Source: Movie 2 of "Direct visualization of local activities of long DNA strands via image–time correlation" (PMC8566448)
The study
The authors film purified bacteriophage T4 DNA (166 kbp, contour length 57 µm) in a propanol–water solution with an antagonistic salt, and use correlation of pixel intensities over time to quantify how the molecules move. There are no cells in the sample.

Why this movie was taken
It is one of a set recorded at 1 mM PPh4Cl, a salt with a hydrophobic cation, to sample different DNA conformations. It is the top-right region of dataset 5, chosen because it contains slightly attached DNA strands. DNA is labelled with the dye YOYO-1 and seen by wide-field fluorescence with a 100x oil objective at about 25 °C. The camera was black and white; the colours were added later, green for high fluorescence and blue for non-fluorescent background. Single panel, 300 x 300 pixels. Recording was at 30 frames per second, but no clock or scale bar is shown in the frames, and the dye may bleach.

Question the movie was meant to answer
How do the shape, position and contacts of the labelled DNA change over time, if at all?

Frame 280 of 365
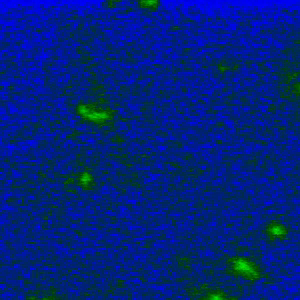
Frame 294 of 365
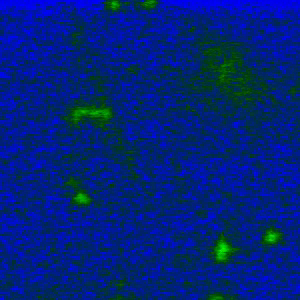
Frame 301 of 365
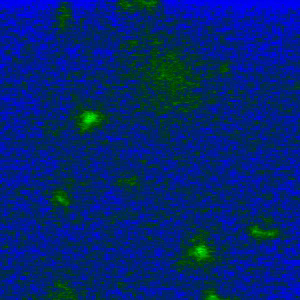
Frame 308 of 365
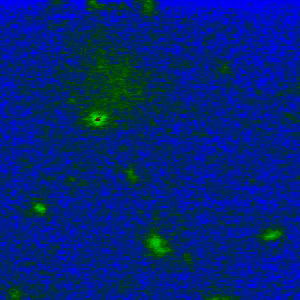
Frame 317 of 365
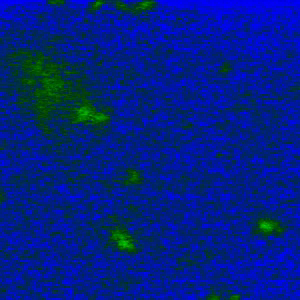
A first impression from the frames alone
Two collinear threads disappear almost together, and the DNA at the bend collapses at the same time. Seen: faint threads leave the bend on opposite sides through 292-294. By 301 both paths are empty, a streak lies near the field edge and a small patch lies at the nearer half's old site. The bend DNA, flat at 292-294, is compact at 301. Inference: one stretched molecule passed through the bend and broke there. The bend DNA stays in place without the threads, so it has its own surface hold. Its simultaneous collapse suggests the threads had been helping to spread it, although ordinary fluctuation could do the same.

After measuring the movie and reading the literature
Stretched DNA snaps near a surface-held DNA clump
In one event, two DNA threads on either side of a surface-held clump of DNA vanished within about a frame of each other and recoiled apart; the clump had begun shrinking two frames earlier, as the threads dimmed, and soon spread out again without them.

The reader compared frames 294 and 301. With every frame in view the event resolves into a snap, and it happened once. Two faint threads run from the bend, upward and down to the right, through frame 296. In 297 both are gone near the bend; the upper piece ends about 45 px above it and the lower piece is a patch by its anchor. A step test puts both losses at 297, within one frame of each other in 99% of resamples. The same approach finds the visible right-hand break in this movie at frame 51. The streak and patch at 301 are the recoiling pieces.

This supports one stretched molecule parting near the bend, though two molecules sharing an attachment would look the same in one colour. Light bookkeeping could not settle where the cut lay; one version suggests the lower patch holds less light than the lower thread had. The bend DNA stays in place, so it has its own surface hold.

The second inference fares worse. The bend DNA shortens from 48 px at 294 to 27 at 296, before the threads vanish, at all four thresholds. One result cuts against calling them untouched at that point: both were dimmer at 295-296 than in any of 79 earlier windows. A wider band shows the upper thread's light was normal at 296, so I read it as still present, but partial damage is not excluded. The stronger evidence is what follows. Without threads the bend DNA re-extends to 36-48 px within a few frames, and its median length is 43 px after against 39 before. Of four compact episodes only one adjoins the loss. Its right tip moved in by 5-6 px, about half of it explained by lost thread light.

The cause is untested. YOYO-1 under a mercury lamp makes photo-damage the ordinary explanation, and breakage of single T4 DNA this way is published (PMC5561226). A break or release with recoil appears in two of five other movies opened (Movies 7 and 9); joint loss around a clump appears in none, but three were only sampled.

The source chose this region for 'disconnection' and shows other strands parting in Figs 6, 13 and 16, but does not picture this break. I rate it a new example of a known event. Whether the bend lets the thread slip or is the weak link needs more events, two colours and a lamp series.

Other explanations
1) Two molecules sharing an attachment at the bend that failed (about 25%). For: one failure frees both, and the bend DNA was rearranging. Against: near-collinear threads. One colour cannot decide.
2) Bend contraction loaded the thread and led to the break (about 15%, overlaps with 1). For: collapse and thread dimming begin together at 295, and the mid-thread signal at the other break in this movie was also low one frame earlier (9.6 at 50 against 18.5±4.8). Against: 2 of 2 earlier compact episodes left both threads intact, and dim frames may only reflect sideways motion.
3) Partial thread failure at 295 caused the collapse, completed at 297 (about 7%). For: the dimming. Against: wide-band upper light normal at 296, and re-extension at 302-304 without threads.
4) Threads pulled the right tip outward (about 15%). Right edge 113 px (270-294), 107 (297-303), 108 (321-365); adding a synthetic thread to later frames gives back 2-3 px of a 5-6 px shift at thresholds 18-35, and the edge had already drifted from 116 to 113.
5) Bleaching, focus or splice (<2%): sudden, with visible recoiling pieces and steady controls.
6) Release from a distant anchor (<5%): recoiled DNA remains at both tethers.

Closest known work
Nearest opened paper: PMC5561226 (passages): real-time double-strand breakage of single T4 DNA with YOYO-1 as photosensitiser, two-step kinetics, Yue Ma a shared author. Same DNA, dye and event; differs in having no thread past a held clump. 
PMC8566448 (source, opened): stretched T4 strands disconnecting (Figs 6, 13, 16); not this event or its timing. 
PMC3799460 (opened): beta-mercaptoethanol added to suppress photonicking of YOYO-stained DNA; supports the cause only. 
PMC11841032 (opened): migrating entanglement loci; no breakage or recoil in the passages read. 
PMC7407297 (abstract only): propanol and lambda DNA shape. 
PMC3809393 (searched for YOYO, no match): not relevant.
Left as new: only the joint emptying on both sides of a held clump, once, and the clump's earlier shrinkage.

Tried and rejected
Tip retraction as proof of tension: about half is lost thread light. Light bookkeeping to place the cut: too noisy, and the right-limb version used misplaced coordinates. Two first attempts at the right-limb positive control missed the limb and were replaced by a traced path. Automatic streak rows (constant 77-79) were unreliable and replaced by row profiles. Width along the thread as a pinning test was flat at 6-8 px. Frames 308-318 dropped.

